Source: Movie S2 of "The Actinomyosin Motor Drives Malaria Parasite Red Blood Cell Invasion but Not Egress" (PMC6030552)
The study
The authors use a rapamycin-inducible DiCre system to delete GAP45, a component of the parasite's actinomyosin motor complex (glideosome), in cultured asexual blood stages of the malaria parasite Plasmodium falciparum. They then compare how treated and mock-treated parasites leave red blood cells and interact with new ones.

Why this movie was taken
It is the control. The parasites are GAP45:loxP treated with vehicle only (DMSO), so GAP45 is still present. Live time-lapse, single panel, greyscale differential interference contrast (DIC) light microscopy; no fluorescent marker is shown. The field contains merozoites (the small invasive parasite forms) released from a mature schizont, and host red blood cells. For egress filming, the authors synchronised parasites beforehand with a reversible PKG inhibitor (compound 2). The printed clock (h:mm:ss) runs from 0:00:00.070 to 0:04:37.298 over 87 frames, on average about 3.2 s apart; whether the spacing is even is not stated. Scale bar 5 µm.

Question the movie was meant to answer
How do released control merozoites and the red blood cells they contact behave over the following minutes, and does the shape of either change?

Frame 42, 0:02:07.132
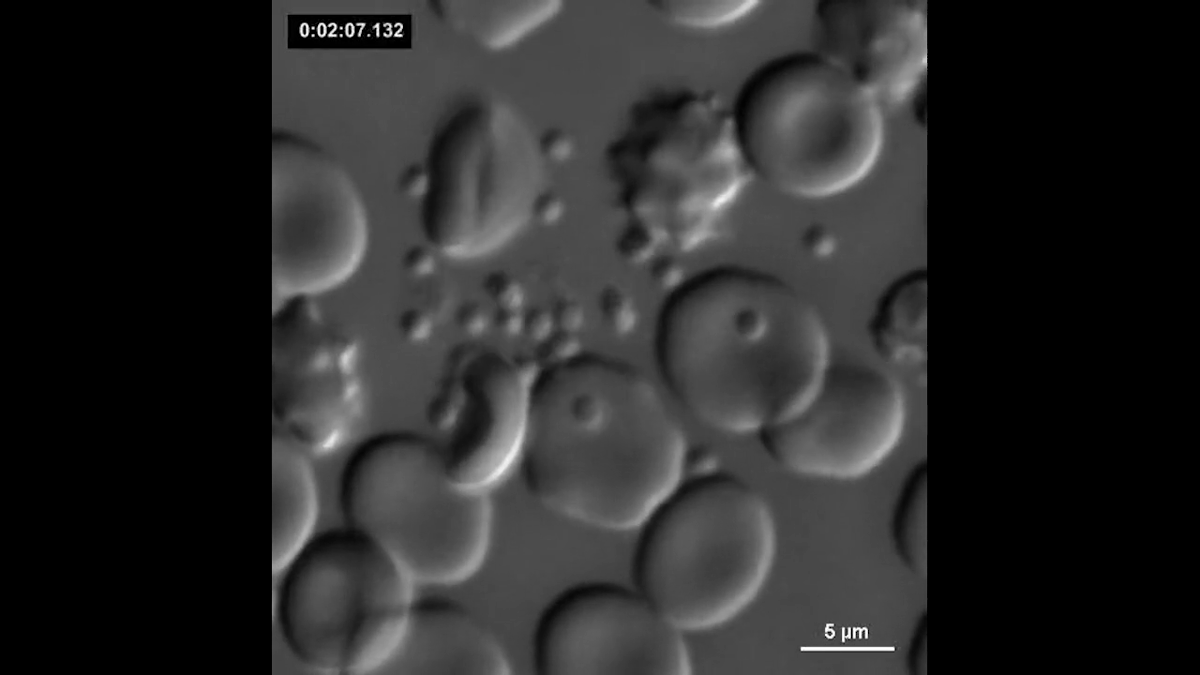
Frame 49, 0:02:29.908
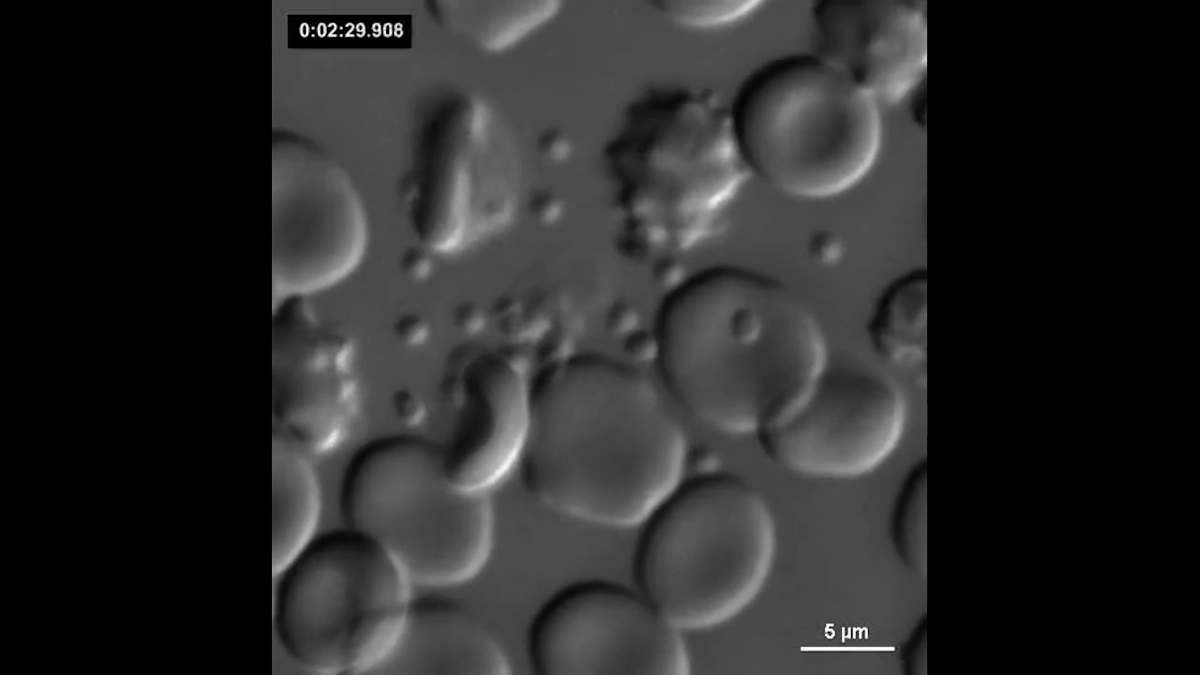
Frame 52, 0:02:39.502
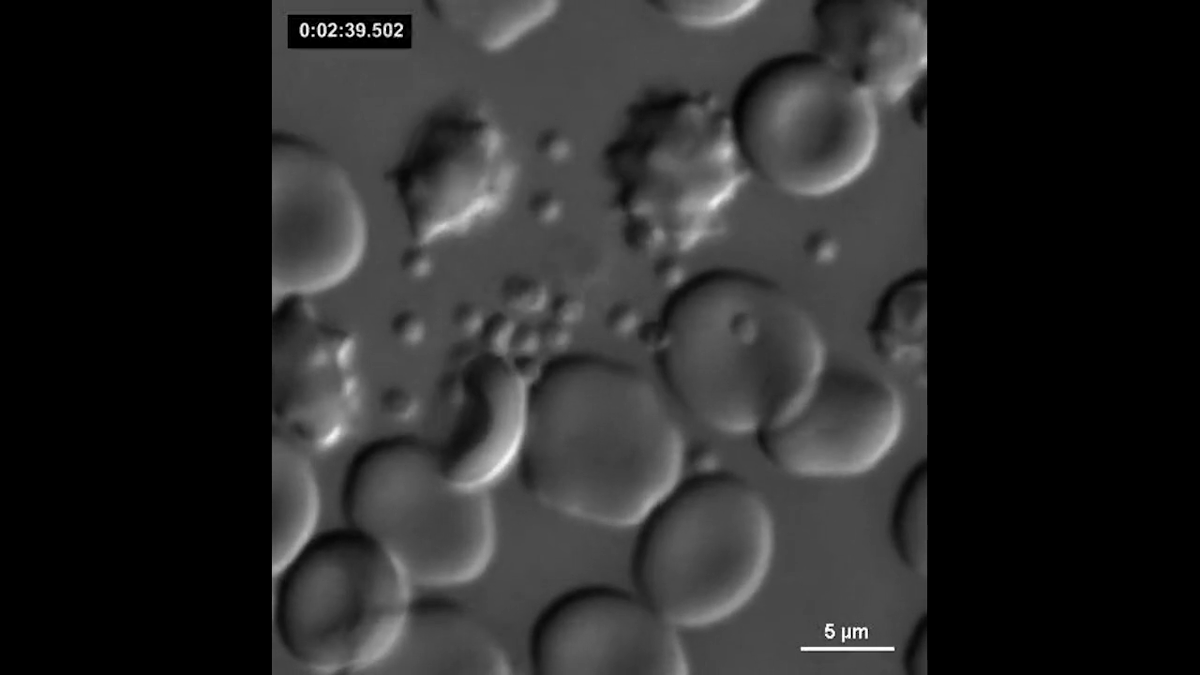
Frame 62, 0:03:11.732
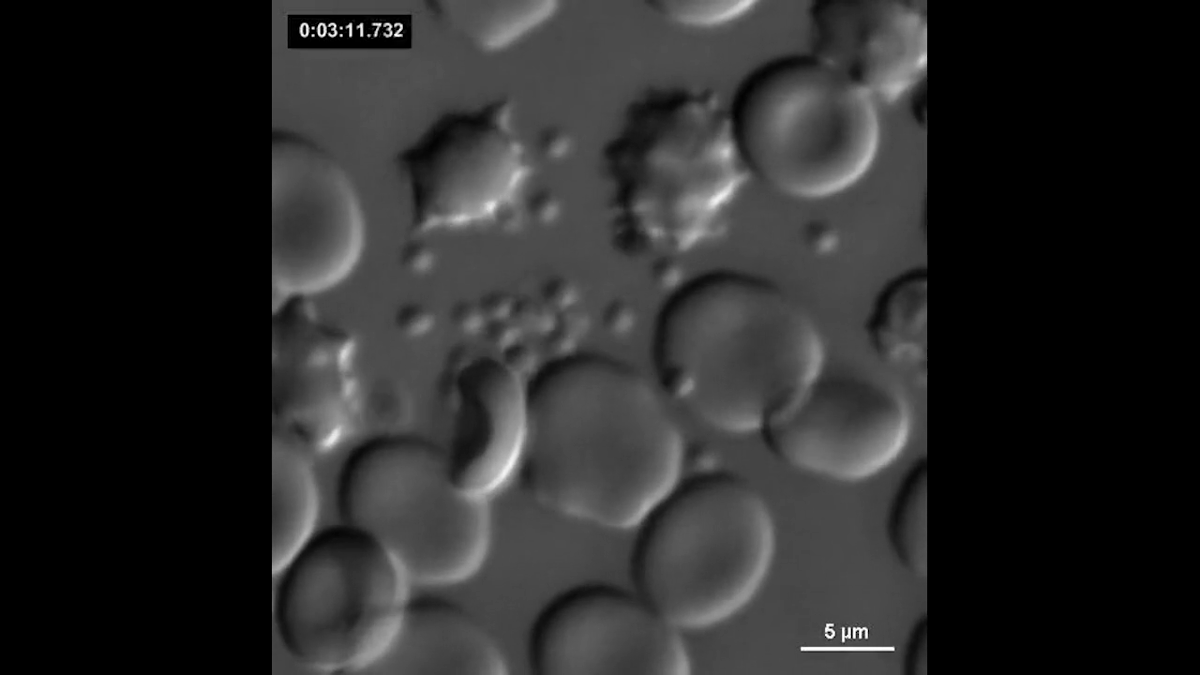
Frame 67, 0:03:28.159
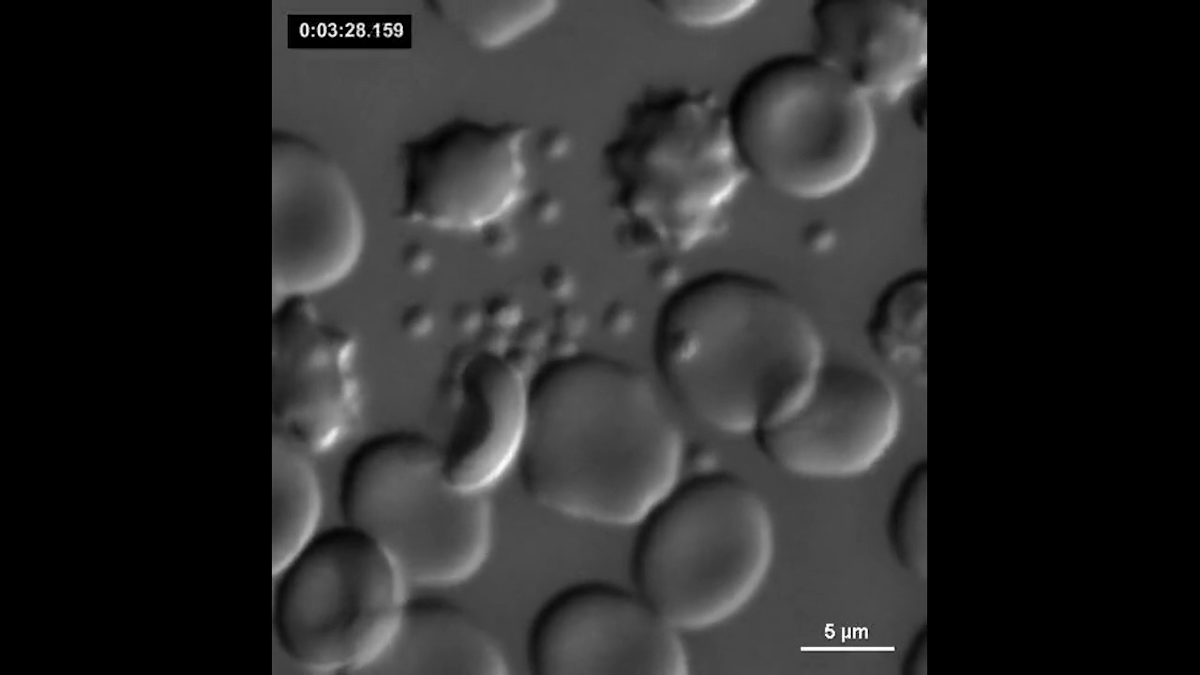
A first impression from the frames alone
Attached merozoite shrinks to a dot in place over about 30 s, with no host buckling or spiking afterwards. Seen: the body keeps its position for more than a minute, then goes from round (149.9 s) to small (169.4 s) to a dot (175.8 s) and is nearly gone at 182 s, while neighbouring merozoites stay sharp. The host is still smooth about 95 s later. Known (from the notes): internalisation averages about 10-11 s and spiking follows most invasions. Inference: this may be slow, end-on entry through the flat face, an entry that never triggers the host response. Alternatives are a parasite lifting straight out of focus, or one on the far side of the cell. Together with the spiked upper-left host, it suggests that spiking and entry can come apart in both directions within one control field.

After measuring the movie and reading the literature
Probable late parasite entry leaves host smooth
In one filmed case, a malaria parasite that had sat on a red cell for about a hundred seconds shrank to a point and vanished within about 30 s while its host became about 4% narrower; it probably entered the cell, which grew no spikes before the film ended about 98 s later.

The decisive test cannot be run here: no z-stack, fluorescence or ring follow-up shows a parasite inside, and this is one event.

A malaria merozoite normally contacts a red cell, deforms it, pauses for seconds, enters in about 10-14 s, and about half a minute later the host usually turns spiky. In this control film one merozoite seems to follow that order, with odd timing and no spikes.

Merozoites crease the face of the large right-hand cell at about 37-49 s; one leaves and one settles near the centre. It stays sharp and full-sized until about 147 s. Then its dark and bright lobes draw together: about 20 px apart at 156 s, 13 px at 169 s, 8 px at 176 s. By about 188 s contrast is at empty-face level and it never returns. All four measured free merozoites hold steady. All four out-of-focus readings in the same film are faint but broad, unlike the target. The observation is confirmed; simple lift-off is unlikely.

The first reader missed the best support. The host's diameter is flat while the merozoite sits on it, falls with the shrinkage, and stays about 6 px lower, about 4%, on all five edge pairs. Best steps in four other cells are 0.5-2.1 px. Three of these narrow slightly, so 1-2 px of the host step may be field-wide. In Movie S3, two of two measured motor-deficient merozoites stay full-sized.

I infer end-on entry, about 75% likely. The shrinking disc would be the part still outside, and the host step membrane drawn into the vacuole; neither mechanism is tested. The step resembles the stepwise surface loss measured in labelled 3D imaging (PMC8206130).

The interpretation needs trimming. The host did buckle, but earlier. 'Never triggers' is too strong, as the film stops about 98 s after disappearance, although mean published delays are 31-38 s. Entry without spiking is already known: 8-27% of invasions lack it, depending on strain (PMC4344246). The claimed opposite case, the spiked upper-left cell, keeps a merozoite outside, but unseen entry of another cannot be excluded.

What remains is a roughly 100 s arrest and 25-30 s disappearance, long against published averages; full published ranges were not checked. The passages and figures read do not single out this event.

Next: repeat with cytosolic parasite fluorescence, labelled host membrane and fast z-stacks, asking whether late entrants form rings and whether long pauses predict absent spiking.

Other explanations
1) Detachment and drift out of focus (about 9%). Against: 4 of 4 defocused readings in this movie are broad while the target narrows; no lateral motion; does not predict a host step.
2) Move to the far face or under the cell (about 5%). Against: concentric narrowing in place, no reappearance. For: single focal plane.
3) Collapse or lysis of the merozoite on the surface (about 5%). For: disappearance in place. Against: no debris or ghost seen; does not predict the host step.
4) Entry with incomplete sealing or later ejection (about 4%). Not seen to frame 87; cannot be excluded afterwards.
5) Focus change or drift artefact (about 2%). Against: neighbours and stationary edges steady; opposite-edge pairs remove translation.
For the host step alone, tilting, flattening against the right neighbour, early rounding, or a small field-wide component (three of four other cells lose about 1-2 px) could contribute. Overlap with the right neighbour changes at frames 77-87, after the step.

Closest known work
Nearest: PMC4344246 (Weiss 2015, passages opened). Same: echinocytosis follows most but not all invasions (3D7 76.7%, D10 72.7%, W2mef 91.9%, delta-EBA175 83.8%), so entry without spiking is already known. Differs: mean pre-invasion 9-13 s, internalisation 10-11 s, delay to spiking 31-38 s; here about 100 s, about 25-30 s, and none by about 98 s.
PMC7644091 (passages opened): control internalisation 12-14 s; pre-internalisation pause 3.7 s, rising to 10.7 s in PfMyoA-K764E and also longer in PfMyoB-cKO; some internalised merozoites are later ejected; spiking onset proposed to follow a set time after its stimulus. Its attempts were defined by echinocytosis, so a case like this would be left out.
PMC8206130 (Geoghegan 2021, passages opened): invaded red cells lose surface area stepwise as the vacuole forms (16 cells, labelled 3D). The 2D host step here is plausibly the same thing.
PMC6030552: the source, passages opened.
Left as new: only the combination in one control event of a roughly 100 s arrest, slow disappearance and a smooth host. Published maxima or full distributions of these times were not examined, so it is not known to lie outside them.

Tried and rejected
Derivative-of-Gaussian fit: degenerate amplitude and width, replaced by lobe separation and contrast; its later frames agree in direction. Threshold-area diameter: did not fall cleanly as contrast vanished, not relied on. A check printed nothing. S3 diameters in a check used wrong cell centres and are discarded; a check replaces them. Single-edge shifts of 3-5 px in the top-right cell at the same time looked like a field-wide shrink; tested with opposite edges the cell mostly translates, with a best step of -0.9 px, though two pairs fall 1.5-2.5 px. The lower-left cell dips about 2.5 px at frames 57-63 and partly recovers. 'No host buckling' is true only afterwards: the host was creased earlier. The opposite dissociation (spiking without entry) is not established: the spiked upper-left cell keeps a merozoite outside it in the frames viewed up to 87, but another may have entered unseen.

